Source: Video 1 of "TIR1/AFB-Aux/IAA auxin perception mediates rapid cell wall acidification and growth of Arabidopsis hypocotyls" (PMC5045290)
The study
The authors use genetically encoded sensors, drugs and mutants in dark-grown Arabidopsis thaliana hypocotyls to ask how the hormone auxin is perceived and how cell wall pH and growth relate to it.

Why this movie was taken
It follows one hypocotyl segment before and after auxin is added. Three-day-old dark-grown seedlings are decapitated and kept on auxin-free medium to deplete their own auxin. The segment expresses apo-pHusion, a sensor of pH in the apoplast (the cell wall space). It combines GFP (green), which is quenched by low pH, with mRFP (magenta), a pH-insensitive reference. In the overlay, whiter walls mean higher pH and more magenta walls mean lower pH. The synthetic auxin NAA (10 µM) is added at time 0; an "NAA" label is printed on the treated frames. Confocal imaging; the printed clock (hh:mm) runs from -00:15 to 01:00 over 16 frames, about 5 min apart. Scale bar 50 µm.

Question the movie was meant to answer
Do apoplastic pH and the size of the segment change after auxin is added, and if so, when and where?

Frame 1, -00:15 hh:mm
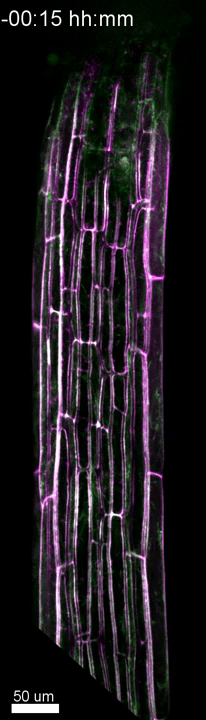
This hypocotyl segment is a column of elongated cells, some roughly 200 µm long, glued together through shared walls and stacked end to end. Each cell is a turgid vacuole-filled cylinder whose wall limits its growth. In the acid-growth model, drawn from other work, plasma-membrane H⁺-ATPases pump protons into the apoplast, and the lower pH activates expansins that loosen the wall, so that turgor can stretch the cell lengthwise. Decapitation removed the main auxin source, the shoot apex and cotyledons. The experiment asks whether returning auxin, as NAA, changes wall pH and segment length, and in what order.

Fifteen minutes before NAA, the tissue should be auxin-depleted, with low pump activity and slow growth, although one frame cannot show a growth rate. Apo-pHusion outlines the cells and leaves their interiors largely dark, as expected for a sensor in the wall space. GFP remains strong alongside mRFP in many inner longitudinal walls, suggesting a relatively high apoplastic pH. The outer flank walls and several end walls are more mRFP-dominated, so they may be more acidic, though optical depth could contribute. The diffuse, disordered end is probably the cut site. This is the baseline for pH and length.

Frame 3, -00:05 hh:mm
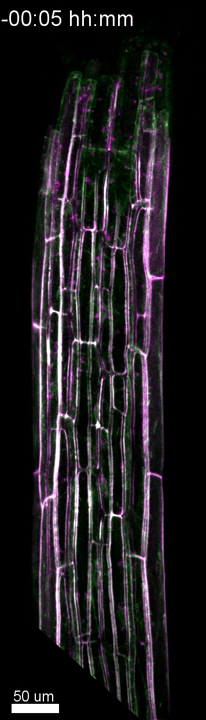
The auxin-depleted segment barely grows during this baseline. Over ten minutes the end walls along both flanks and through the inner files keep their spacing to within about a micrometre or two, so turgor is not measurably stretching the walls.

Apoplastic pH looks nearly steady, perhaps drifting upward. Several inner longitudinal walls, especially toward the cut end, become slightly whiter as GFP gains relative to mRFP. That would fit weak H⁺-ATPase activity with little auxin, but slight refocusing could also do it, as the cut cells are now sharper. The outer flank walls and their end walls stay mRFP-dominated, so the spatial difference persists.

Small mRFP-channel puncta become more numerous inside cells, mostly near the cut, and shift between frames. They may be sensor in acidic vesicles or vacuolar compartments, where GFP is quenched but mRFP survives, or autofluorescent plastids carried by streaming. Either way, they do not report wall pH. Any later elongation or wall acidification can be judged against this quiet baseline.

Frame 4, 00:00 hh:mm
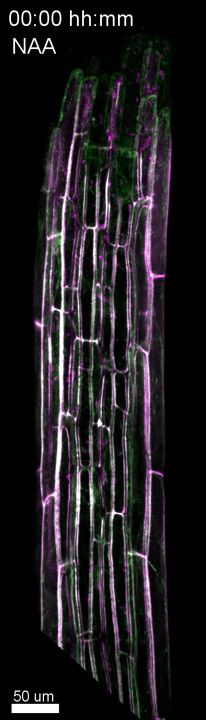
NAA has just been added, and the segment has not visibly responded. End walls in the flank and inner files keep their spacing to within a micrometre or two, so turgor is still not measurably lengthening the cells. The inner longitudinal walls keep strong GFP beside mRFP, while the outer flank walls remain mRFP-dominated, so there is no clear acidification. This is expected: NAA must first enter the tissue, and in other auxin-depleted hypocotyls growth typically accelerates only after a lag of minutes.

GFP-rich strands and patches become clearer inside some inner cells. They are probably cytoplasm pressed against the wall or crossing the vacuole, perhaps with newly made sensor in the near-neutral ER. A small focus change may have exposed them, so they say nothing about wall pH. The mRFP puncta remain plentiful in the cut cells and have changed position, as moving vesicles or plastids would.

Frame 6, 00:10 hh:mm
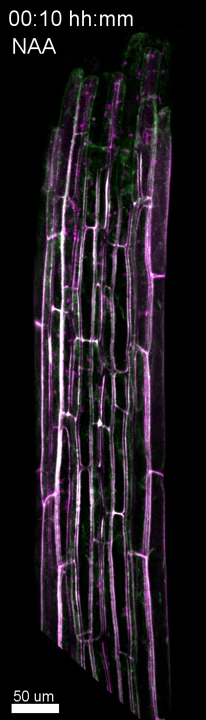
Ten minutes into NAA, the segment's walls have probably begun to acidify, but its cells are still in their growth lag. End walls keep their spacing to within about half a micrometre, so turgor is not yet measurably stretching the cells.

The GFP share falls most in the half away from the cut, by roughly 12-16% in the farthest inner and flank walls, with much of that drop already present at 5 min. Midway along it falls only about 7%, and next to the cut hardly at all. GFP-rich intracellular strands also fade in places, so a focus shift could contribute, but it should not favour the far half.

Proton export faster than the wall can buffer it is the likely cause. In other work, auxin promotes association between TMK kinases and H⁺-ATPases at the plasma membrane within about a minute [PMC8549421], while nuclear TIR1/AFB signalling induces SAUR proteins, which inhibit PP2C.D phosphatases and keep the pumps active [PMC6016943]. The movie cannot tell these routes apart. If this early shift is real, it should deepen and precede elongation.

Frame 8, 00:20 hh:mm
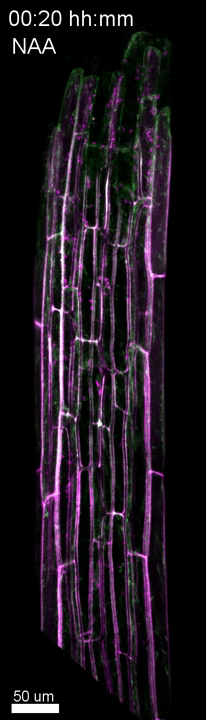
The segment's walls now acidify more clearly, while its cells still show no measurable elongation. mRFP increasingly dominates the inner longitudinal walls in the half away from the cut, with most of the shift coming between 15 and 20 min. This deepening supports the tentative pH fall noted at 10 min. Walls nearer the cut, including one thick longitudinal wall and several end walls, keep more GFP, so the drop is uneven. GFP bleaching or refocusing may contribute, but bleaching alone should not favour one half so strongly.

The likely cause is increased H⁺-ATPase activity downstream of auxin perception, exporting protons faster than the wall buffers them. Cells near the cut may respond less because of wounding, though this is a guess.

End walls keep their spacing to within a micrometre or two. Visible acidification therefore precedes measurable lengthening here, as acid growth predicts, although slower stretching could be below detection and order alone does not prove cause.

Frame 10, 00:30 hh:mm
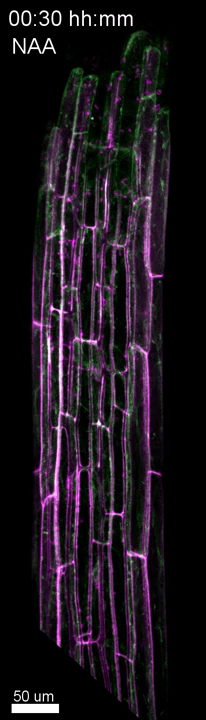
The apoplast acidification now extends through more of the segment, and elongation may be just beginning. Several inner end walls that kept strong GFP at 20 min, including those of the central files, become more mRFP-dominated by 30 min, as does part of the thick longitudinal wall running toward the cut. Walls nearest the cut still keep some GFP, so cells there seem to respond later or less. Both channels dim in places, so refocusing or bleaching may add to the change, but GFP persists inside cells, which argues against bleaching alone.

Sustained H⁺-ATPase activity probably continues to outpace wall buffering. If so, the lower pH should activate expansins and let turgor stretch the walls. The end walls farthest from the cut may have moved about 2 µm away from those nearer it, while most spacings remain unchanged. That is barely above the earlier jitter, so growth onset needs confirmation. Either way, visible acidification came first.

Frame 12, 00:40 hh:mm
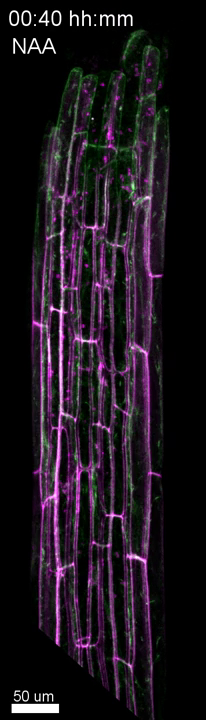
The cells in the half away from the cut are now measurably elongating, which supports the tentative growth onset at 30 min. Measured against landmarks near the cut, the farthest end walls move about 4 µm away in ten minutes, in the same direction in both five-minute steps. End walls midway along shift only about 0.5-1 µm. The stretch is therefore not shared evenly: the far half lengthens by roughly 1.5% in this interval, while the half nearer the cut lengthens hardly at all. Cell widths show no obvious change, so turgor is probably extending loosened walls mainly lengthwise.

The growing half is also where the walls acidified first and most, and their pH there has hardly changed since 20 min. Acidification meanwhile deepens midway along the segment: a GFP-rich inner longitudinal wall and several central end walls become more mRFP-dominated. Other walls nearest the cut still keep GFP. GFP-rich patches inside cells persist, so bleaching alone is an unlikely cause, though refocusing may add to the wall change.

Clear elongation thus follows the clear acidification by 15-20 min, and the tentative first fall by about half an hour. Continued H⁺ pumping with expansin-mediated loosening could explain this order and the shared location, but neither is seen directly.

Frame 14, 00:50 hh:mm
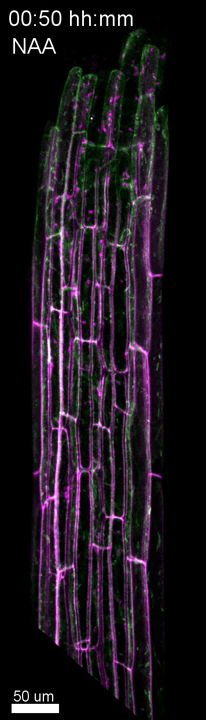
The segment keeps elongating, still mainly in the half away from the cut, although its walls are no longer acidifying. Relative to landmarks near the cut, the farthest end walls move about another 3.5-4 µm away, shifting the same way in both five-minute steps, but less in the second. Those midway along move about 1 µm or less, and those near the cut hardly at all. The rate is close to that of the previous ten minutes. Files show no obvious widening.

Apoplastic pH shows no further drop. In the half away from the cut it has been nearly level since about 20 min, and midway along since about 40 min, so much of the growth has taken place in walls whose acidity was already steady. Several walls near the cut keep GFP. A short inner wall near a flank and a few other walls look slightly whiter; the short wall was GFP-rich before NAA and has only partly regained that look, so this is at most a local rebound and could be refocusing. Proton export may now be roughly balanced by buffering and proton re-entry, a guess that would keep the walls acidic enough for turgor to continue extending them.

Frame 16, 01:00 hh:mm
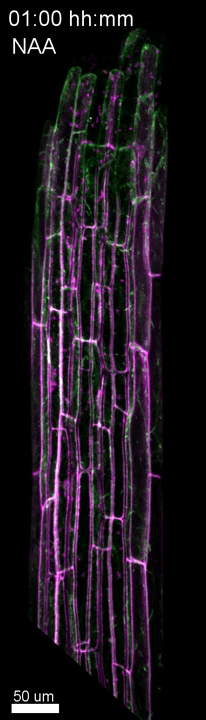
The cells away from the cut are still elongating, but more slowly. Measured against landmarks near the cut, the farthest end walls move only about 2 µm more, against 3.5-4 µm in each of the two preceding ten-minute intervals, and the last step is the smallest since 30 min. Since NAA was added, the visible segment has lengthened by roughly 2%, but unevenly: about 4% in the half away from the cut and about 1% in the half nearer it, with no obvious widening.

The apoplast remains at its new acidic level, with at most a slight local whitening and no further drop: mRFP dominates most walls away from the cut, and GFP persists nearer it. The short GFP-rich inner wall near a flank stays whiter than at 40-45 min, near but below its pre-NAA state. Continued H⁺ pumping balanced by leak and buffering could hold this state while turgor extends loosened walls. Why growth slows at steady pH is open; stiffening walls or falling turgor are possible.

Slender GFP-rich rods, about 7-11 µm long, change position inside cells. They are probably ER bodies, which are spindle-shaped and occur in the epidermis of Arabidopsis seedling hypocotyls [PMC6959254], carried by streaming and holding sensor awaiting secretion.

Acidification thus preceded detectable growth, was strongest where growth was greatest, and was sustained during it, though one segment cannot prove causation.

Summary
In the acid-growth model, auxin raises H⁺-ATPase activity, and the more acidic apoplast activates expansins. Turgor can then stretch the loosened walls. These molecules are not seen here; apo-pHusion reports only wall pH, and end-wall spacing reports growth.

Before NAA (-00:15 to 00:00), the depleted segment held many GFP-rich inner walls, indicating relatively high pH, and its cells lengthened by no more than about a micrometre in all. At 00:05-00:10, walls away from the cut probably began to acidify. Between 00:15 and 00:20 their GFP share dropped sharply, to about two-thirds of its starting level, and then stayed nearly level. Walls midway along kept falling until about 00:35-00:40, and those nearest the cut changed little. Cells possibly began lengthening at 00:30 and measurably did so by 00:40, almost entirely in the half away from the cut. Total lengthening was roughly 2% by 01:00, about 4% in that half and 1% in the other, without obvious widening. Growth was fastest at about 00:35-00:45 and then slowed, while wall pH stayed low. Steady proton export balanced by leak and buffering could explain that plateau.

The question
Yes: apoplastic pH falls and the segment lengthens after NAA. Acidification is tentative at 00:05-00:10 and clear at 00:20, strongest in walls away from the cut and weakest nearest it. Elongation is tentative at 00:30 and clear at 00:40, and it is concentrated in the same half. Compare 00:00 with 00:20 for pH change without measurable growth, and 00:20 with 00:40 and 01:00 for growth.

The movie answers well that both change and that they share a location; their order is less secure. Slow early growth could lie below detection, the overlay gives no calibrated pH, and focus shifts. The GFP share also rose between -00:15 and -00:10 without treatment, so small changes need caution. It shows one segment without a mock-treated control, so it cannot prove causation.

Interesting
1. Cells near the cut acidify and stretch least. In the companion fusicoccin movie, where the H⁺-ATPase is activated more directly, the near-cut cells of another segment acidify strongly and stretch most, beginning within about 5 min. Cut-adjacent walls therefore can acidify and grow, so wounding alone need not disable the pumps; auxin delivery, perception or developmental stage may differ here. I am fairly sure of the pattern and unsure of the cause. Test: give NAA and then fusicoccin to one segment, with mock controls, and map GFP/mRFP and strain against distance from the cut.

2. Most elongation happens after pH in the growing half has levelled off, and growth then slows without pH recovering. Growth may need a pH threshold rather than continued acidification, with another limit such as wall stiffening later. I am fairly sure of the plateau and the slowing, less of the cause. Test: clamp wall pH with buffers, or inhibit or activate H⁺-ATPases at 00:40, while measuring growth.

3. Slender GFP-rich rods, about 7-11 µm long, move inside cells. They are probably ER bodies carrying sensor awaiting secretion. I am fairly sure of the rods, less of their identity. Test: co-label an ER marker and image a *nai1* mutant, which is defective in ER bodies.

